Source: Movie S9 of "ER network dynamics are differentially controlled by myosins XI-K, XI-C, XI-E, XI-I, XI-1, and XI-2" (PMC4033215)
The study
The authors transiently express motor-less tail domains of several class XI myosins, intended to act as dominant-negative inhibitors, in tobacco (Nicotiana tabacum) leaf epidermal pavement cells, and film the cortical ER to test whether its movement and remodeling are affected.

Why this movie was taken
It compares two cells expressing the same construct, the mRFP-tagged myosin XI-1 tail, at relatively different levels. Four panels, left to right: Movie 1 (ER of the first cell), its tail expression, Movie 2 (ER of the second cell), its tail expression. Green is GFP-HDEL, the ER marker; magenta is the mRFP-XI-1 tail, apparently shown as a still reference image. Confocal imaging, 3 days after infiltration. The methods give 50 frames per 80 s (about 1.6 s apart) for the ER time lapses; no clock is printed, and playback timing is not stated for this file. A scale bar is drawn, but its length is not given for this movie (10 µm in the others).

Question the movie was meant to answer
How does the ER behave over time in each of the two cells, and does this depend on the level of tail expression?

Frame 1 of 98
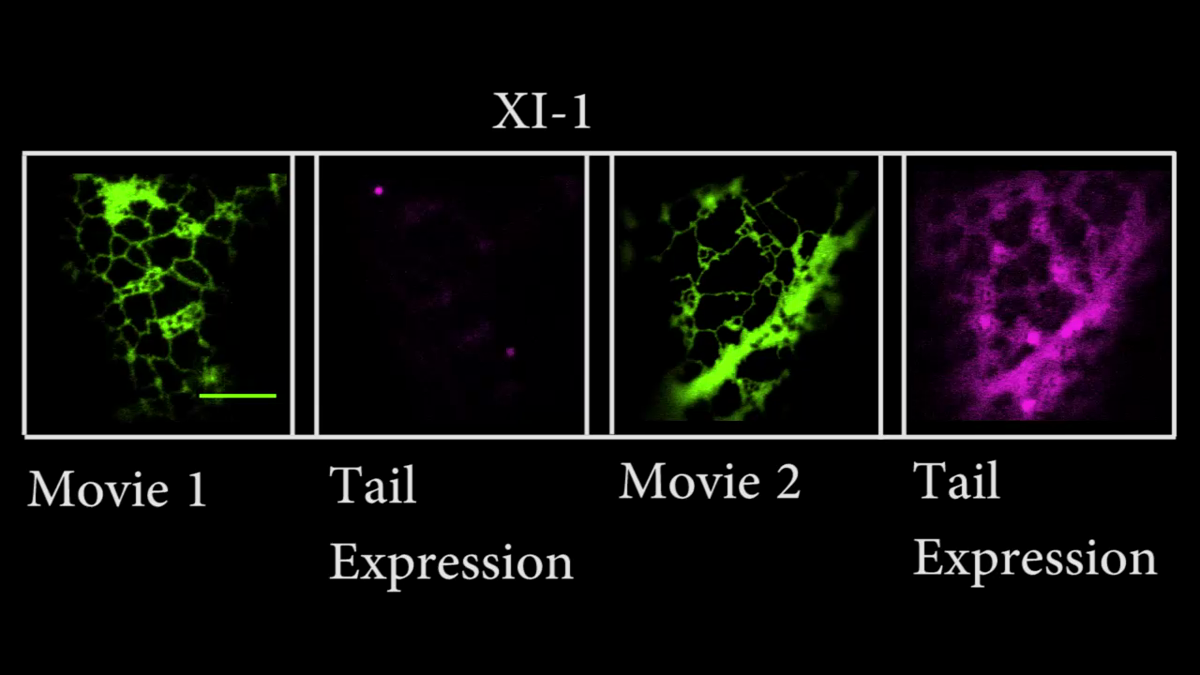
These are two leaf epidermal pavement cells, each with its cytoplasm pressed into a thin layer between vacuole and wall. In that layer the cortical ER, its lumen filled with GFP-HDEL, forms tubules joined at three-way junctions, interspersed with flat cisternae. In plant cells generally, class XI myosins walking along actin drive much of the ER's streaming and remodeling: tubules extend, slide and fuse, and sheets open into tubules. The XI-1 tail lacks the motor, so it probably competes with native myosin for cargo or forms dimers that cannot walk. The test is whether more tail means a stiller network.

The first cell holds little detectable tail, mainly two puncta, and its ER is a polygonal mesh with a broad cisterna and smaller, perforated sheet-like patches. The second cell holds far more tail, spread through the cytoplasm with some brighter puncta. Its ER combines a thick band, probably a cytoplasmic strand since the tail signal is concentrated along it too, with long thin tubules around large openings and small clusters of tight loops.

Both networks remain connected, so high tail expression has not dismantled the ER. The thick band could equally be a normal streaming route, and one frame cannot show whether either network is moving.

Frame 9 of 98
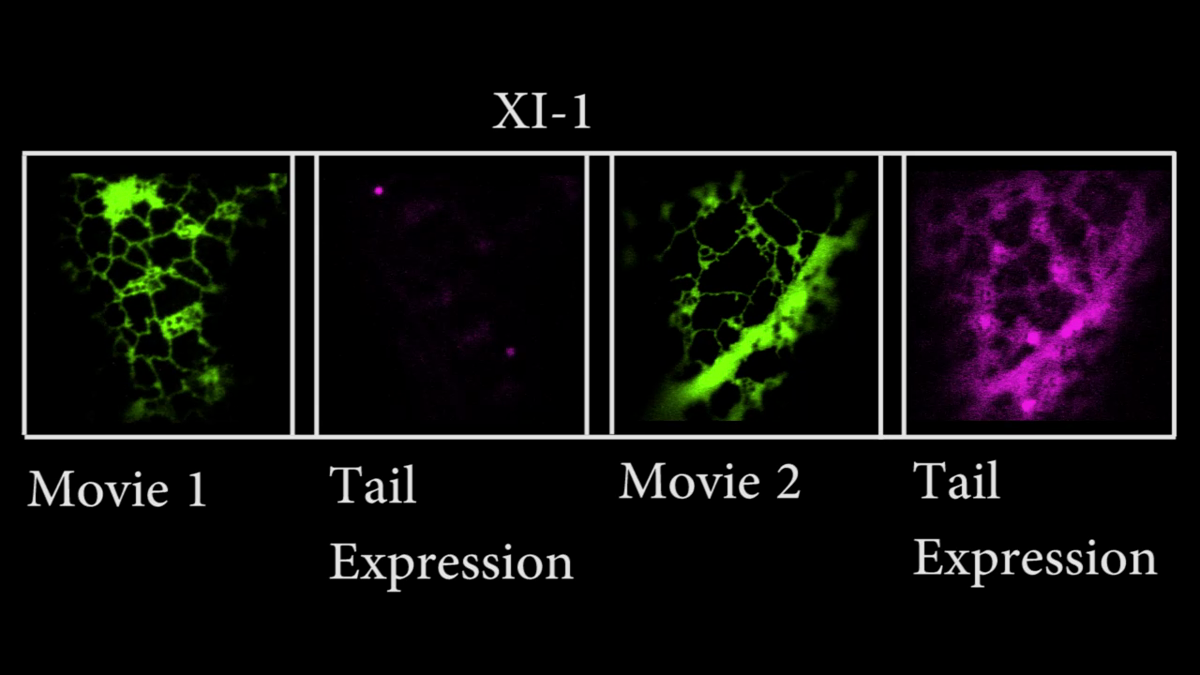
The ER of the high-tail cell is still remodeling, and mostly beside the thick strand. A cluster of tight loops draws out into a ladder-like chain reaching toward the strand, and a small looped patch against the strand shrinks until little of it remains. The strand's ER itself shifts, with its ragged, perforated margin becoming smoother in places. Farther away, the clustered loops and the long tubule crossing the large opening largely hold their positions.

This amount of tail has therefore not frozen the network. Residual native myosins could be pulling tubules along actin, or flow in the strand could be dragging the attached ER; the frames cannot separate these, and a small focus shift could account for some of the smoothing.

The low-tail cell changes less: its main polygons and perforated patches persist, with slight reshaping of the broad cisterna and of the sparse lower mesh. So far, more tail does not mean a stiller ER, but the interval is brief and the two regions differ in architecture.

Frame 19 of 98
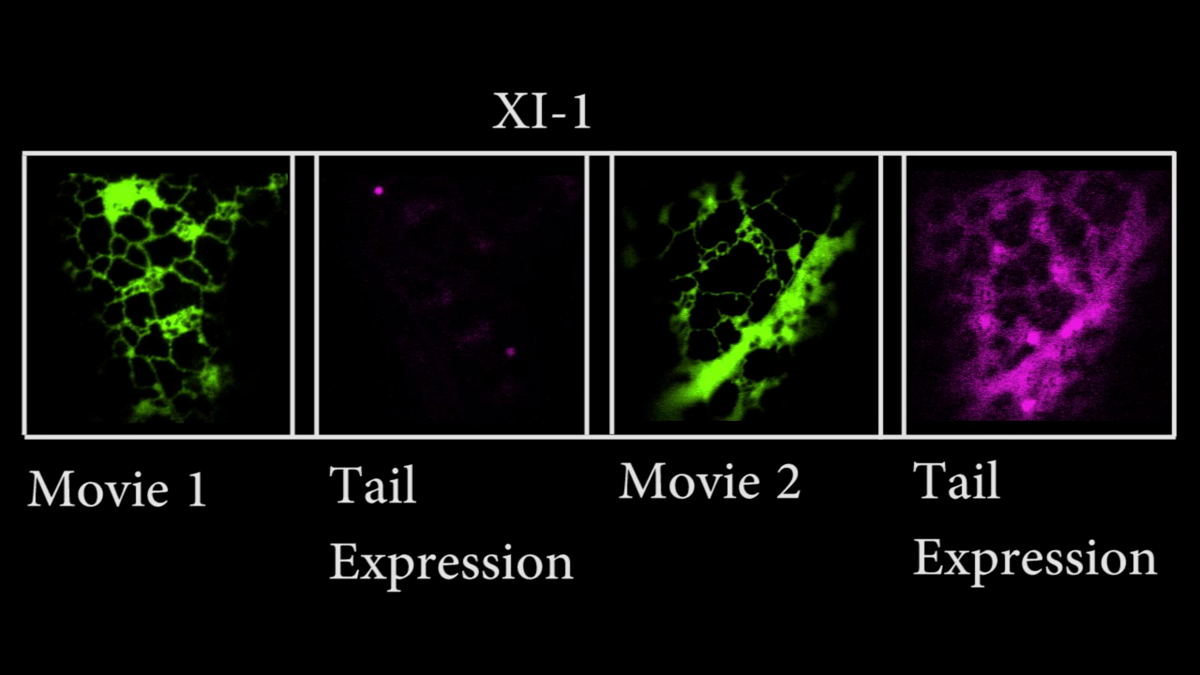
The ER of the high-tail cell keeps remodeling, and some of the rearrangement reverses. The ladder-like chain that had reached toward the strand begins to gather back into a compact cluster of small loops. Nearby, the small triangular cisterna beside the strand changes shape but keeps its size, so this sheet domain is stable rather than growing out of tubule. Loops reappear along the strand's margin and its ER opens into more small holes, undoing the earlier smoothing.

By the end of the interval, a fine tubule with a free tip, about 1 µm long, has sprouted from a junction at the strand's edge into the large opening. Such sprouting is an early step in building a new polygon, so tubule outgrowth is still possible with this much tail.

The gathering of the chain fits pulling forces that come and go, with membrane tension drawing tubules back on release, though drag from the strand remains possible and focus could affect its perforations. Farther-off tubules and clusters mostly keep their positions.

In the low-tail cell the main polygons also persist, while the broad cisterna's edge and the lower perforated patch reshape. Neither network is frozen, and the low-tail ER is still not visibly livelier.

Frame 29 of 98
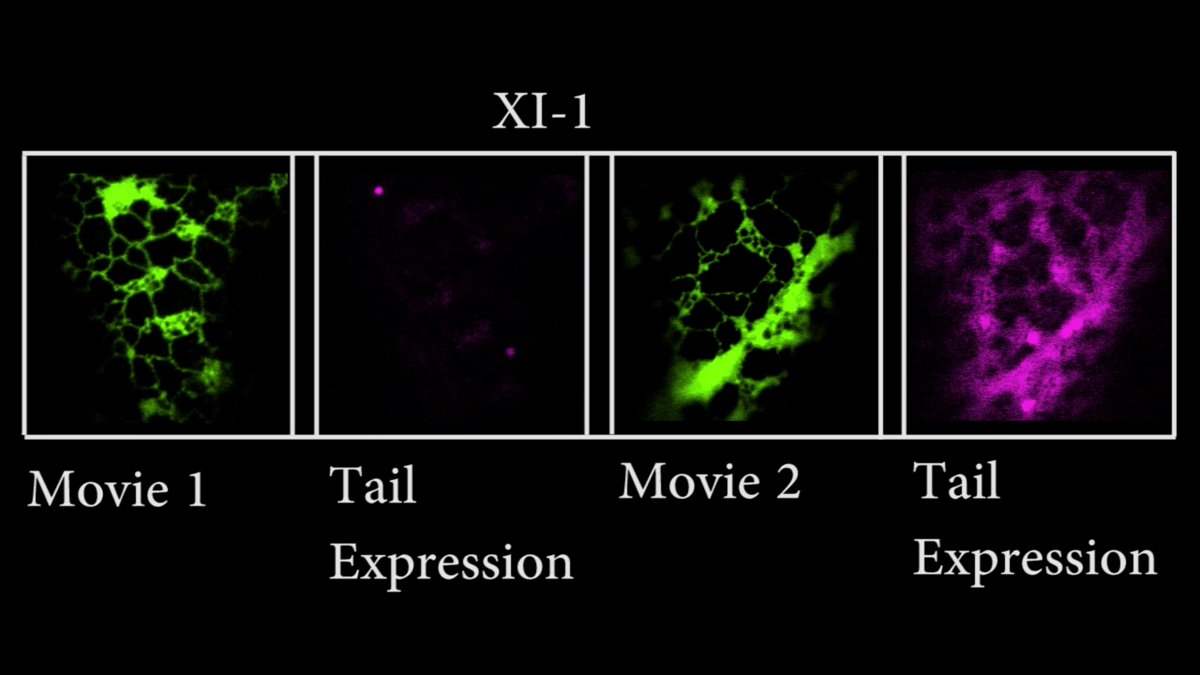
The high-tail cell builds a new ER connection. The free tubule that had sprouted from the strand's edge grows across the large opening at about 0.5 µm/s and meets a framework tubule by frame 25, almost certainly fusing with it. The new three-way junction then slides along that tubule to the neighbouring looped cluster, so one opening has become two polygons. A tubule that extends, stays attached and slides this way is probably pulled along actin by remaining myosin, although growth along a microtubule or with moving cytoplasm would look similar. High tail has therefore not blocked tubule growth or fusion here.

Along the strand, the upper stretch of ER narrows and its margin becomes more notched, leaving clearer gaps between membrane-rich stretches, so ER is probably being redistributed or moving slightly out of focus. The looped cluster stays compact, and the small cisterna at the strand becomes blockier.

Persistent junctions with mobile links between them suggest that some sites are anchored, perhaps at ER–plasma membrane contacts, though no contact marker is present.

In the low-tail cell, the broad cisterna and most polygons persist, while the lower perforated patch swings toward a level position and the sparse tubules shift modestly. The two cells still show no clear relation between more tail and a stiller ER.

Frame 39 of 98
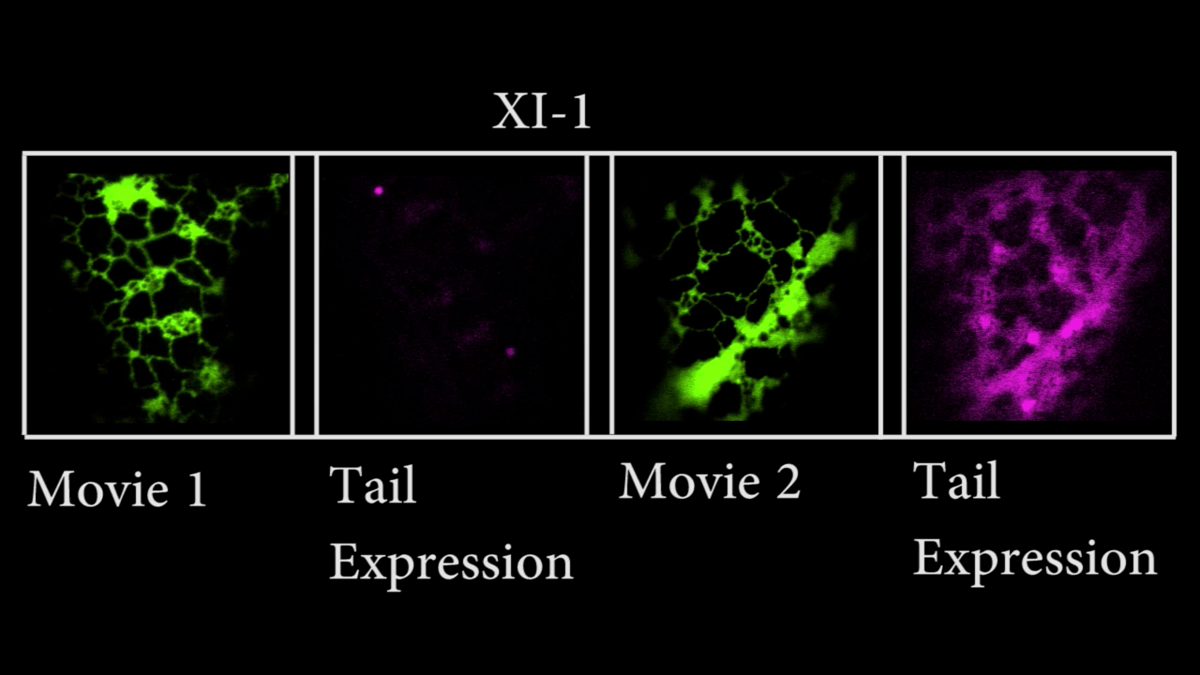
The high-tail cell is redistributing ER along its strand: the upper stretch thins and opens into a chain of small holes, leaving the membrane-rich upper end joined to the middle only by narrow, perforated bridges. Sheet there is probably being converted to tubules or carried along the strand, which continues last interval's notching and makes a passing focus shift a less likely sole cause. The looped cluster keeps its place, but its filled upper part clears into distinct small loops. The nearby small cisterna persists, so sheet and tubule domains coexist within a short distance. On the fine tubules facing the strand, a small triangular junction opens and closes a tiny loop without leaving its position, while the new polygon boundary and the long tubules of the outer framework hold.

In the low-tail cell, the central perforated patch opens into clearer loops and the sparse lower tubules are rearranged, while the broad cisterna stays put. Both cells therefore remodel on a stable scaffold. High tail expression still has not stopped remodeling. Partial slowing in either cell is quite possible, though, because the ER in this paper's tail-free control movie rearranges faster than in both.

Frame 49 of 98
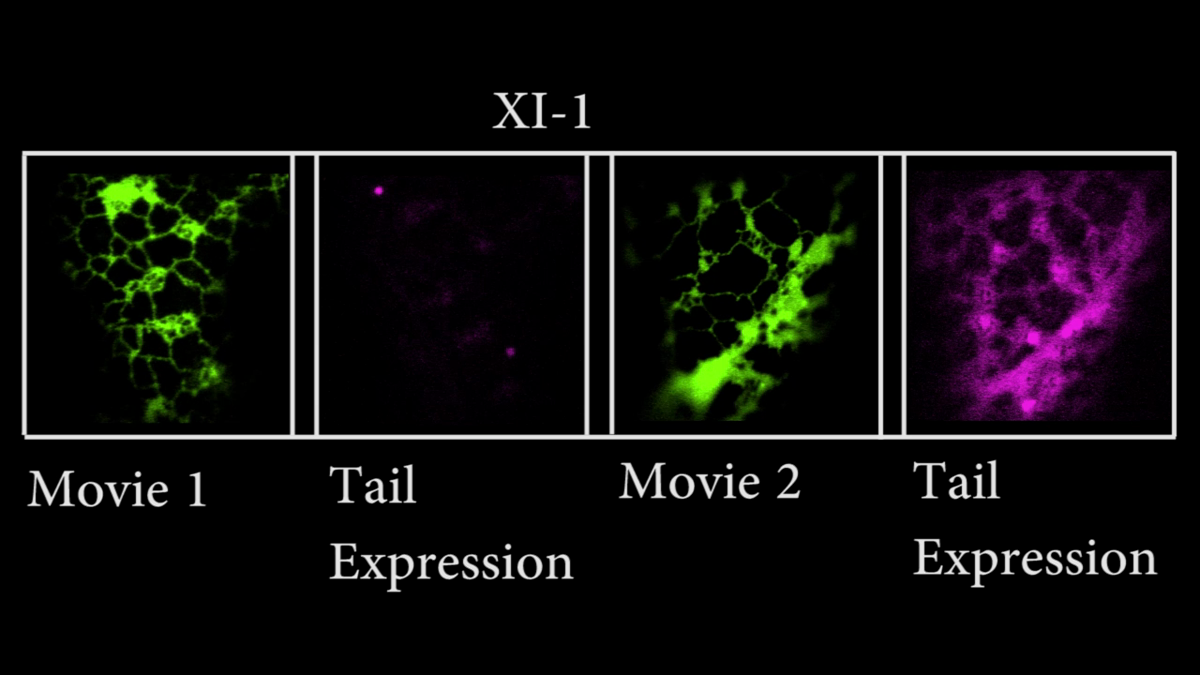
The high-tail cell keeps redistributing ER within its strand, now spreading membrane that had been concentrated. The dense mid-strand mass gives way to a broader, dimmer, finely perforated sheet, and the narrow bridges to the upper end widen into a meshwork, partly undoing the thinning of the last interval. Membrane is probably sliding along the strand while sheet and tubule interconvert, although a shift in depth could contribute to the dimming.

The small looped junction on the facing tubules stays where it was, and the gap between it and the strand narrows because the strand's margin has spread toward it. The junction is thus not being reeled in, which fits local anchoring better than retraction of its tubules. The looped cluster, small cisterna and outer tubules also keep their places.

In the low-tail cell, the lower perforated patch loses its compact, oval form while the surrounding polygons largely hold. Remodeling therefore remains local in both cells, and in the high-tail cell it remains most extensive along the strand, so local architecture may matter as much as tail level.

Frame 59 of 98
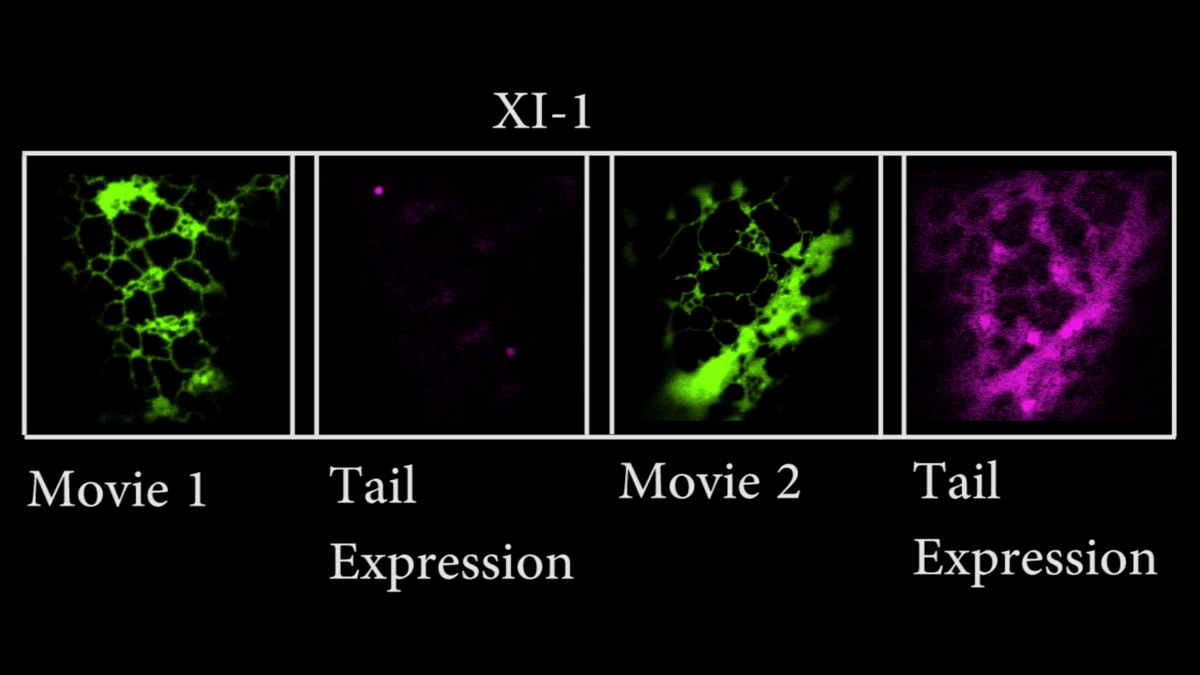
The high-tail cell's ER now remodels out in the tubular network as well as along the strand. The looped cluster, still a short ladder pointing at the strand, contracts into a rounder group of loops late in the interval, while the tubule linking it to the strand gains small loops of its own. A ring-shaped junction across the large opening changes outline and narrows slightly but keeps its hole, so it has not filled into sheet. The small polygon facing the strand, bounded by the same tubules as before, also persists as its sides shift slightly.

The small cisterna beside the strand draws out into a wedge toward the strand's upper end, so this hitherto stable sheet is starting to be pulled on or invaded by strand ER.

Within the strand, mid-strand ER gathers into denser patches separated by holes, again partly reversing the previous spreading. The long outer tubules hold.

In the low-tail cell, the upper side patch opens into clearer loops and the lower patch fills in, while the main polygons and broad cisterna persist. High tail still permits local remodeling, probably through residual myosin, passive membrane tension or both.

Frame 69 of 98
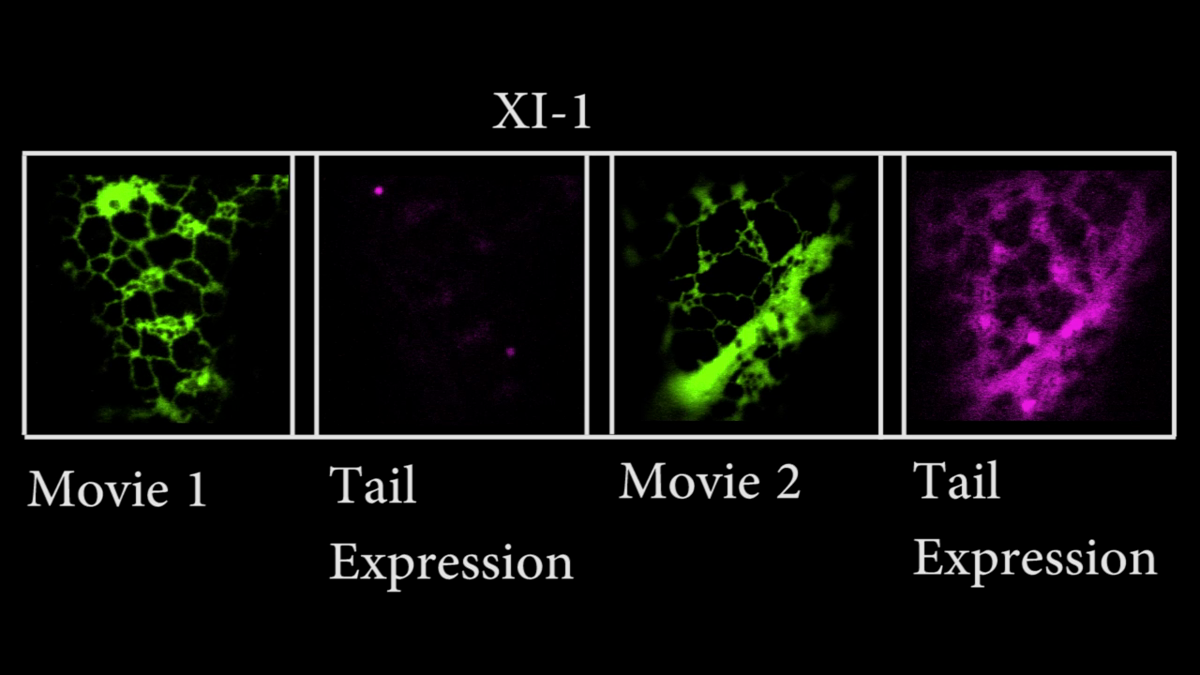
The high-tail cell is consolidating ER along its strand, and the strand takes in a neighbouring sheet. The narrow neck above the dense lower end fills and straightens into a continuous thick band, and the gaps between the middle and upper stretches close while small holes remain. The small cisterna that had stood beside the strand is drawn out along its margin and becomes continuous with it. Membrane is probably sliding along the strand, possibly on the actin bundles expected there, although a small change in depth could also add to the filling.

The looped cluster opens from a rounded group into a triangle as its two links, to the cisterna and to the facing tubules, are brought together at one junction near the strand's edge. The triangle's tip points to that junction. This shape fits tension through the link, from residual myosin or from drag by the strand. The small polygon facing the strand persists, and the outer tubules hold.

In the low-tail cell, the broad cisterna clears a small opening, the lowest sheet patch spreads a side arm, and the patch above it brightens and pushes out a lobe, while the main polygons stay. Higher tail still does not coincide with a visibly stiller ER.

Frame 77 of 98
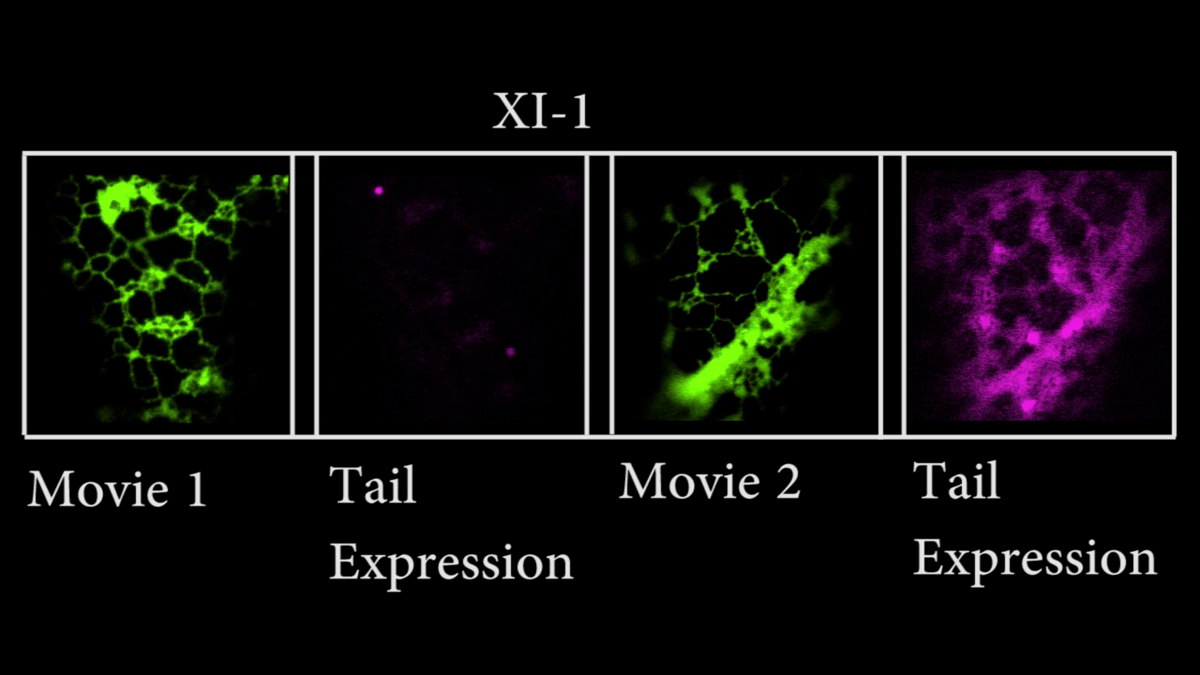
The high-tail cell's strand ER is spreading and perforating again. The dense mid-strand mass broadens into a sheet pierced by rounded holes, while sheet higher up thickens and advances over the fine meshwork at the margin, shortening the exposed link to the looped cluster. Late in the interval, a notch opens between this advancing sheet and the upper end. Filling in one stretch while another opens fits membrane sliding along the strand with sheet–tubule interconversion, and is harder to explain by a uniform focus shift alone.

The looped cluster keeps its triangular outline although the strand margin beside it moves, so it is probably held by its other tubules or by a local anchor. The small polygon facing the strand also persists.

In the low-tail cell, the broad cisterna changes outline while its small opening persists, and the lower tubules and patches reshape, but most polygons hold. Abundant tail still coexists with active remodeling, greatest along the strand.

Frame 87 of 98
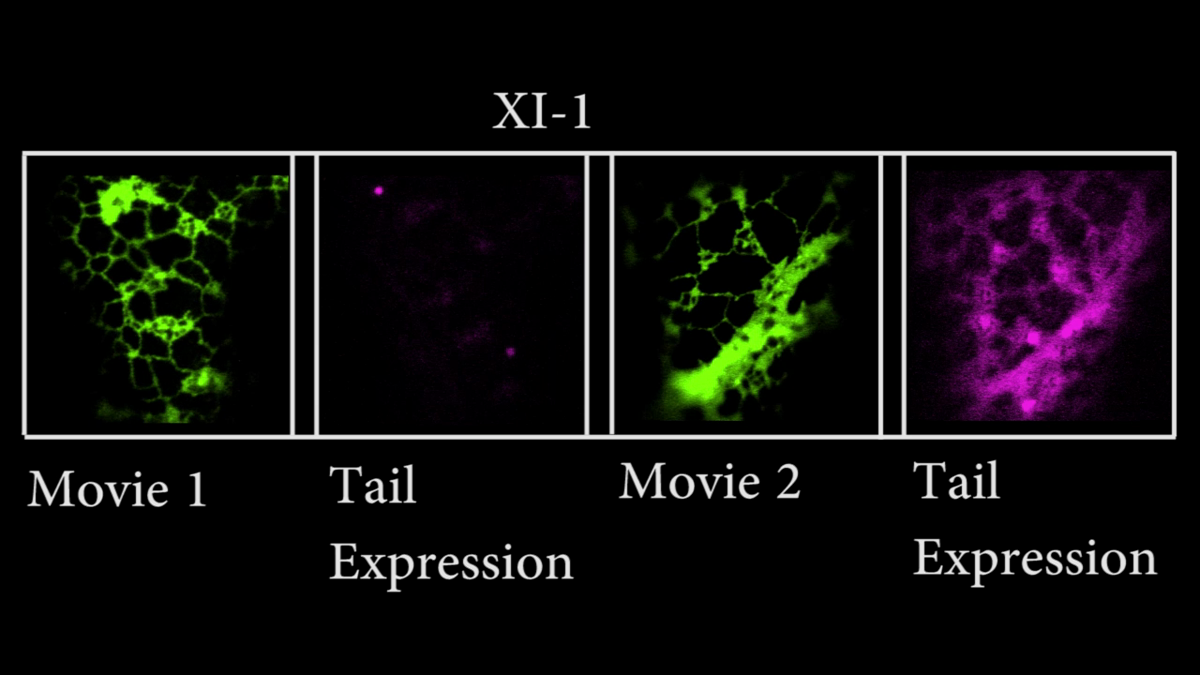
The high-tail cell's strand ER first closes up and then opens again. The notch beside the upper end fills early, making the upper and middle stretches continuous. The upper-middle stretch then narrows into a perforated bridge, with a pointed projection on its margin near the looped cluster's link and a deeper bay on the opposite side. This resembles the thinning seen around frame 39, so the stretch probably cycles between sheet and tubules as membrane slides along the strand. The projection could mark a local pull, or membrane left attached to the link as the sheet withdraws.

Across the strand, a honeycomb of small loops keeps its place while the sheet around it thins. The triangular cluster, facing polygon and outer tubules also hold, so this remodeling does not displace their junctions.

In the low-tail cell, the broad cisterna and most polygons persist, while the perforated patches reshape modestly. The contrast again follows local architecture at least as much as tail level.

